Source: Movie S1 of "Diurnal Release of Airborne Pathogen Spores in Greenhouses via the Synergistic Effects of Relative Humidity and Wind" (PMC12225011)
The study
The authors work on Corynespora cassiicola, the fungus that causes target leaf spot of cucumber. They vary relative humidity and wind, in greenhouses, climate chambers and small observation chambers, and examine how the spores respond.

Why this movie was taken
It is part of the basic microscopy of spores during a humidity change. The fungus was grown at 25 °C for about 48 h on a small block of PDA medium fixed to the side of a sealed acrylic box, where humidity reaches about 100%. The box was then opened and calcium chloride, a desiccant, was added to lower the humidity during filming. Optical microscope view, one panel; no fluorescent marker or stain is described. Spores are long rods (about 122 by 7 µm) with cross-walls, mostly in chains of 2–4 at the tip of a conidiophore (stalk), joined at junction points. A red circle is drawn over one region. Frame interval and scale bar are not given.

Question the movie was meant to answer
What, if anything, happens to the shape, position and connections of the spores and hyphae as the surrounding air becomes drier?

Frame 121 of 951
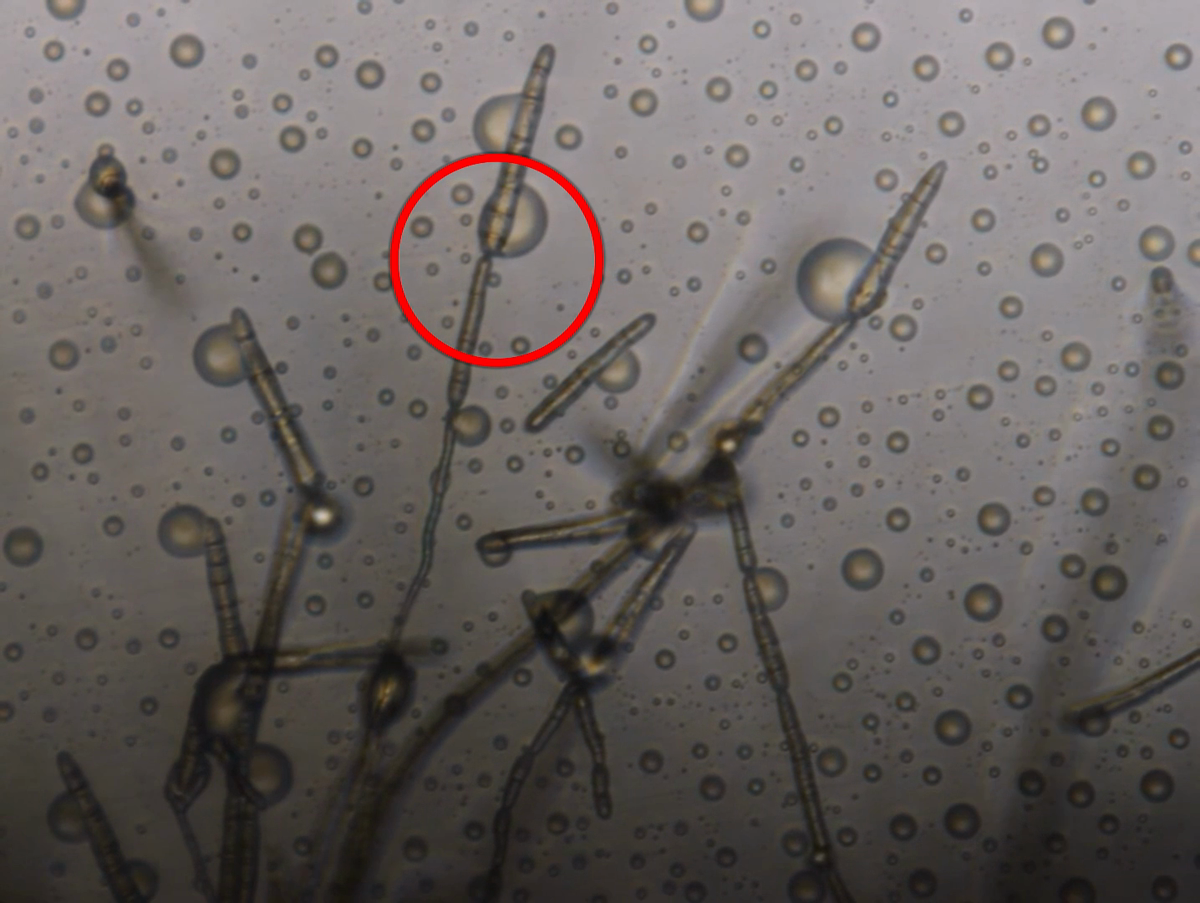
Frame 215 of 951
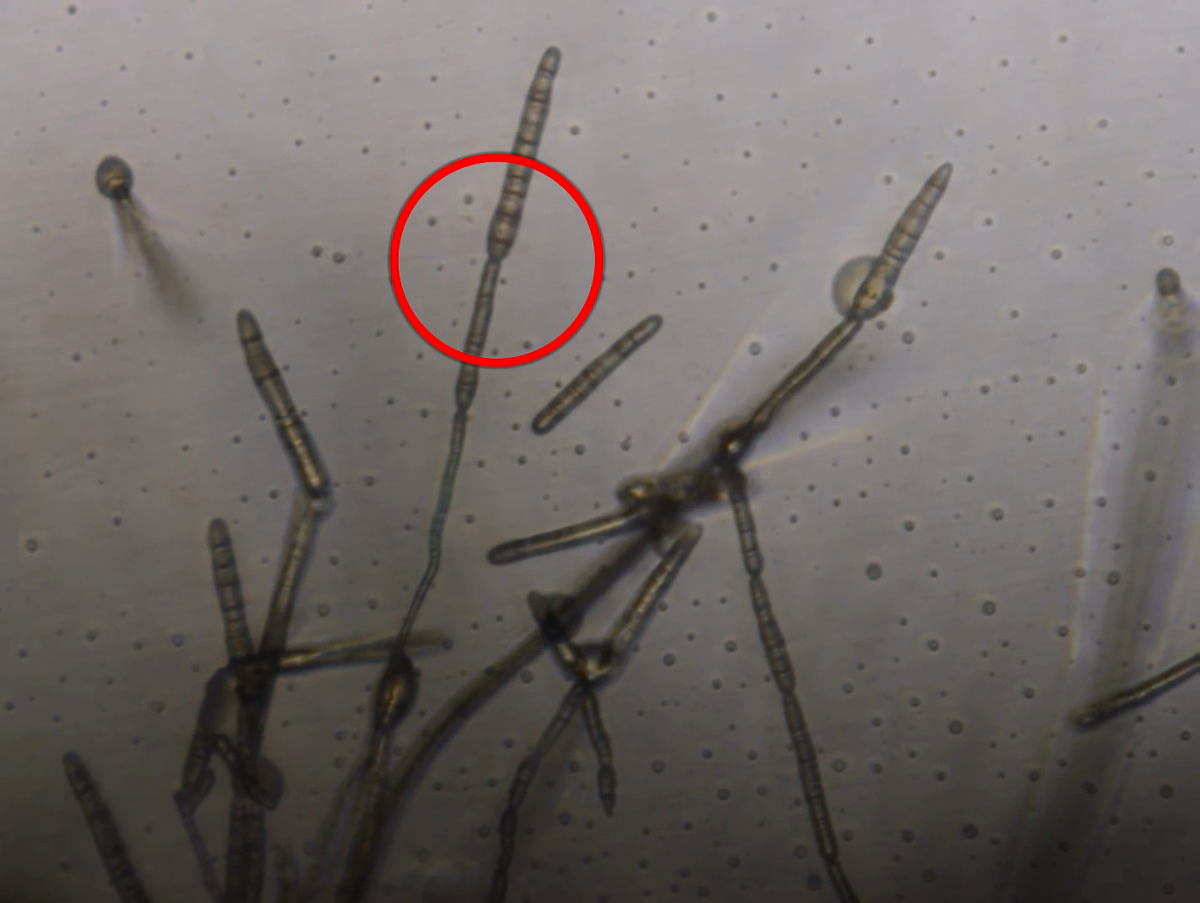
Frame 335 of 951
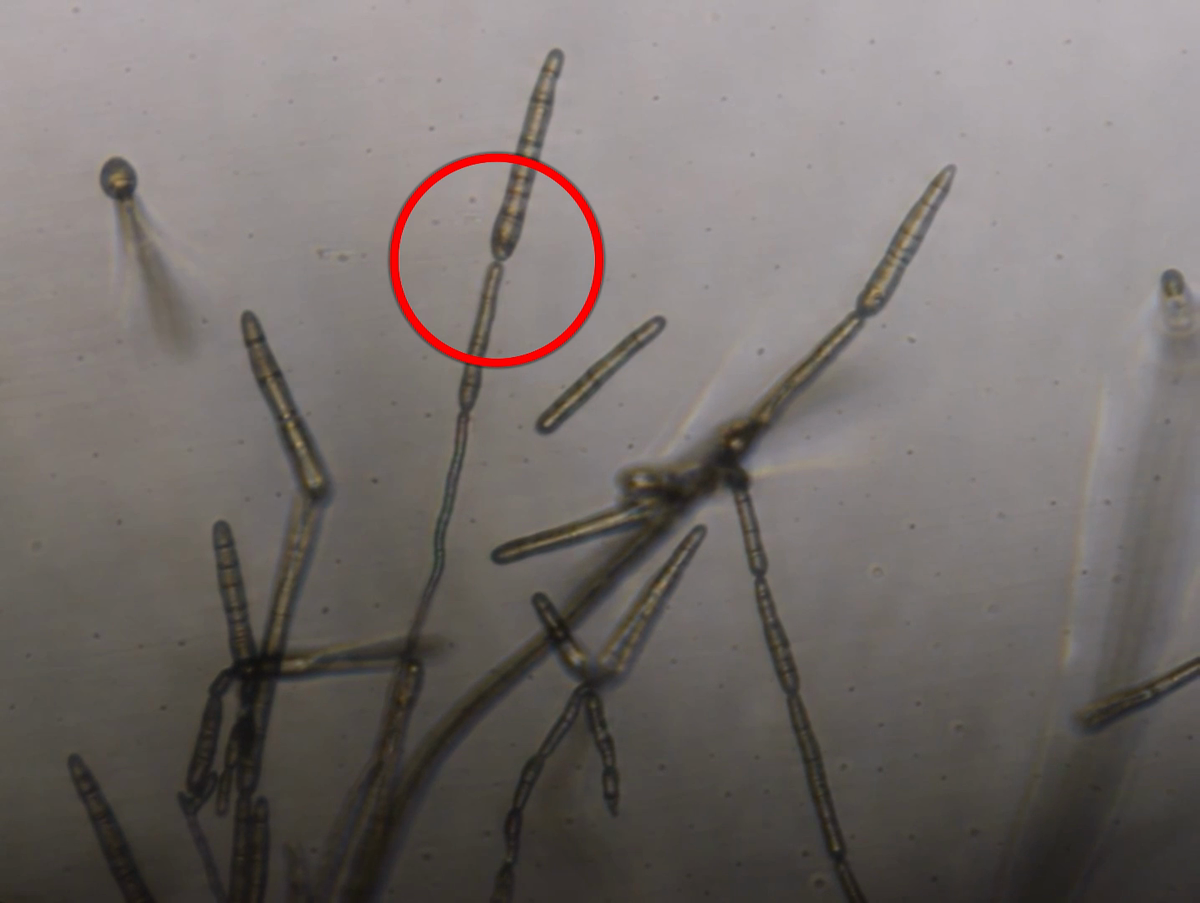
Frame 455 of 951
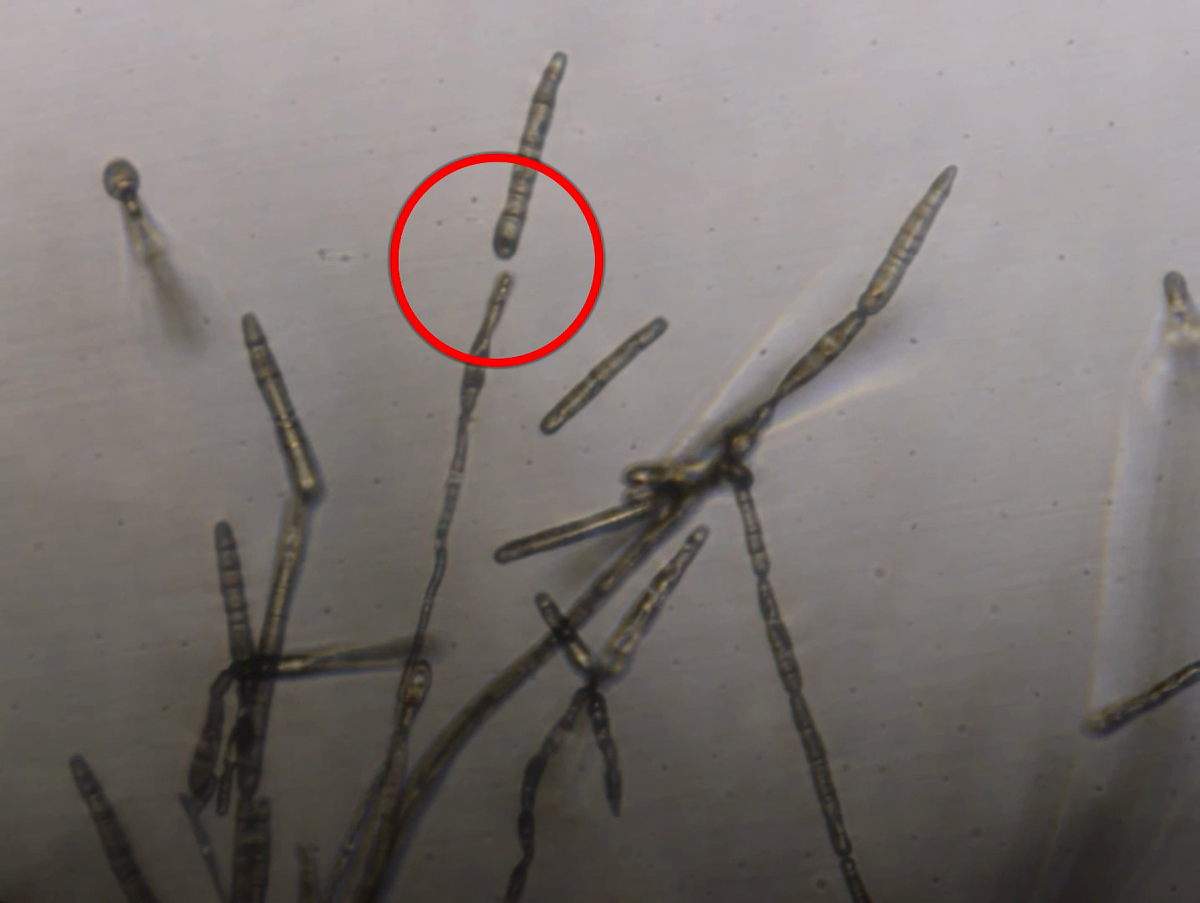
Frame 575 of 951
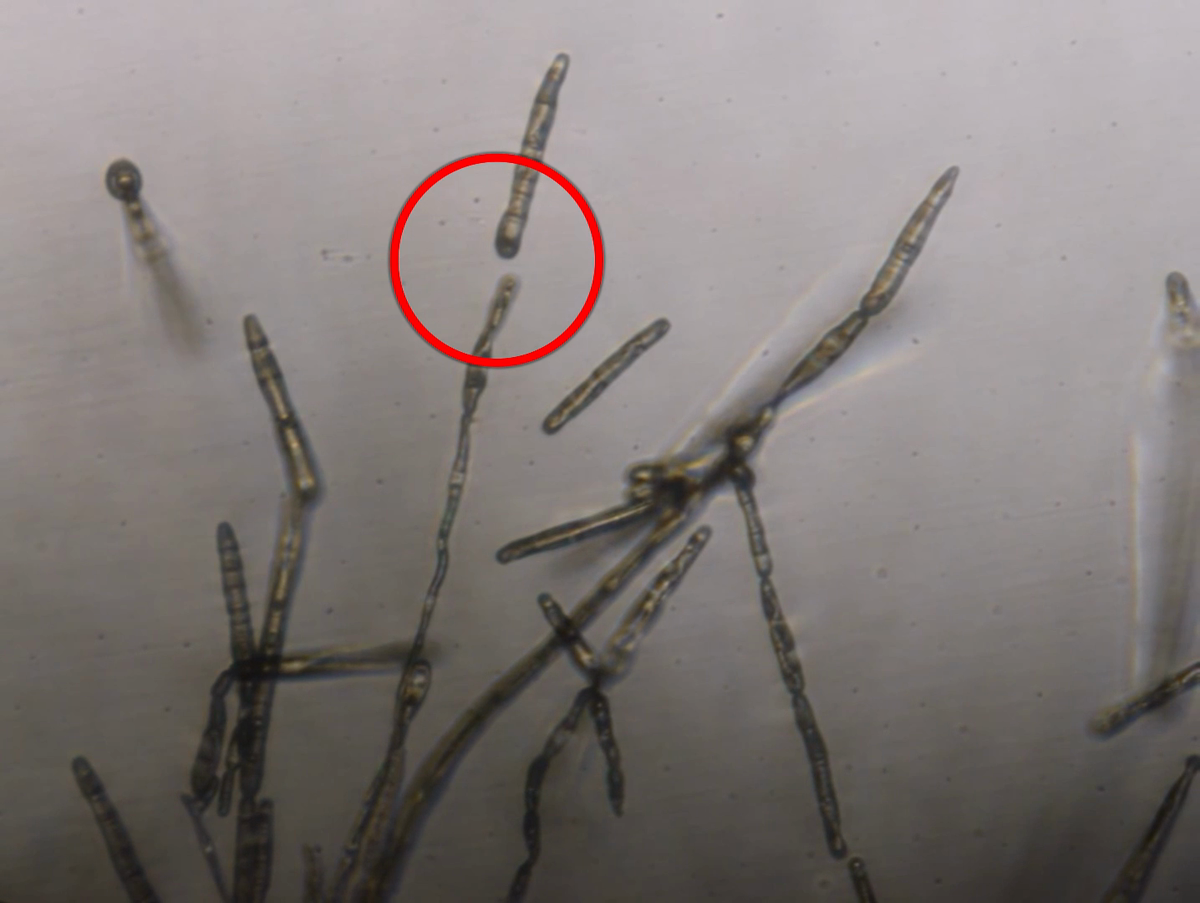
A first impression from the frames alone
A spore junction thins to a pale neck well after its surface water has gone, then parts. Seen: the junction loses its droplet by about 215 and stays continuous for many frames. It becomes a pale neck by about 335 and a clear gap by about 381. The upper spore barely moves while the lower tip draws back. Inference: loss of wall or cell water, rather than loss of the capillary bridge, weakens and loads the joint. The delay and the visible neck suggest two stages, thinning then rupture. Desiccation could therefore be a release step in itself, without wind. Scheduled ageing of the joint remains an alternative because no humid control is shown.

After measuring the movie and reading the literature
Drying spore joint parts after droplets have gone
In one film of a drying fungus, two of at least five visible spore joints came apart well after the water droplets had gone; at the tracked joint the lower spore drew back while the upper one stayed put, and whether a true thin neck formed first cannot be settled.

The first reader described a spore joint that loses its droplet, holds, becomes a pale neck and parts. What is missing comes first: this chain has no humid control, no through-focus stack and no rehydration test, so cause is inferred. All tracking is from one joint.

The parting and the delay are in the pixels. The droplet is gone by frame 211, the joint is continuous at 321, and a resolvable gap appears at about 361-365, growing to about 7 px at 455 and 23 px at the end. In the whole field, two of at least five joints part; the other at about 441-461, as its spore crumples. At least three hold in the same drying air.

The reader was right about who moves. After subtracting wall drift, between 341 and 455 the upper base shifts 1.7 px while the lower tip draws back 6.5 px and swings sideways. The lower spore's middle moves as far, and the next joint hardly moves, so the spore shortens and kinks in its lower part.

The neck is not settled. The constriction is present once the droplet clears. The joint then pales without narrowing until about 333, while landmarks on either side separate. Sliding the clean ends of frame 421 together, with no bridge, reproduces the peak darkness well. Against this, the observed waist at 341-357 is narrower and fainter in total than that model predicts, and the opening is slow and then faster. I lean towards two blurred ends separating, but a real thin bridge remains possible.

Loss of the visible droplet is an unlikely trigger, given the delay. Shrinkage acting on a weakened joint fits best. Since the upper spore and next joint roughly follow the wall, wall contact may supply the load; this is untested. Joint age probably decides which joints fail.

Other films give mixed support. Parting appears in two of five opened: Movie 8 (same species) and Movie 5 (Alternaria). Movies 2 and 3 dry without parting. In Movie 8 one chain already has a gap at the first frame, at 92.5% humidity, and more soon after, which argues against drying as the sole cause.

The result is the source paper's own. Fig 2F prints this joint intact without droplets at 8 min and parted at 12 min. The paper reports tenfold weaker dry joints and no release at constant 100% humidity. What remains is small: which side retracts, and that the circled spore parts without leaving.

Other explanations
1. Real thinning then rupture (about 0.3). For: waist narrower and fainter in total than bridge-free closing predicts at 341-357; slow then faster opening. Against: width constant to 333, no filament resolved, peak darkness fits without a bridge. The sideways swing of the tip and changing end shape could also cause the misfit.
2. Ageing of the joint (about 0.15 as sole cause; likely as a co-factor). For: 3 of at least 5 joints hold; Movie 8 has a gap before drying; its legend mentions mature spores falling by themselves; binding weakens with colony age (Table S3). Against: no release at constant 100% RH over 72 h or at 84% RH, though release is not the same as parting.
3. Loss of the capillary bridge (about 0.05). Against: joint holds for over 100 frames after the visible droplet goes. An invisible film cannot be excluded, and in Movie 8 new gaps appear about when its droplets fade.
4. Gas-bubble jerk (about 0.05). For: one-frame blur at 343. Against: peak OD was falling by about 329; the paper lists Movie S1 as no jolt, no bubble.
5. Focus or drift artefact (under 0.03). Wall drift of about 10 px over 221-949 was subtracted; both ends stay visible.

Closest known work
PMC12225011 (source; opened) is the nearest and the only paper opened. Same: this joint, parting in drying air without wind, weaker dry joints, some joints holding. Differs: no tracking of which side retracts, no pale stage, no discussion of wall holding. Left as new: only those measurements, from 1 joint. Not opened: PMC8478286 (airborne C. cassiicola in greenhouses) and PMC9687187 (humidity and sporulation), seen as search openings only. Eight searches surfaced no open paper tracking a conidial joint parting on drying. Classical drying-discharge work cited by the source (refs 28, 29) was not read.

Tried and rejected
Integer-position template tracking lost sub-pixel drift and gave false stillness; replaced by gradient tracking with wall-speck subtraction. The mark near the upper tip followed wall texture beside the spore, so upper-spore length was not used. The waist-width drop at about 265-281 is a switch in the position of the minimum (123 to 115), not thinning. First kymograph ran out of memory, redone. My first draft called the neck fully explained by blur; the width and integrated-darkness misfits do not allow that.

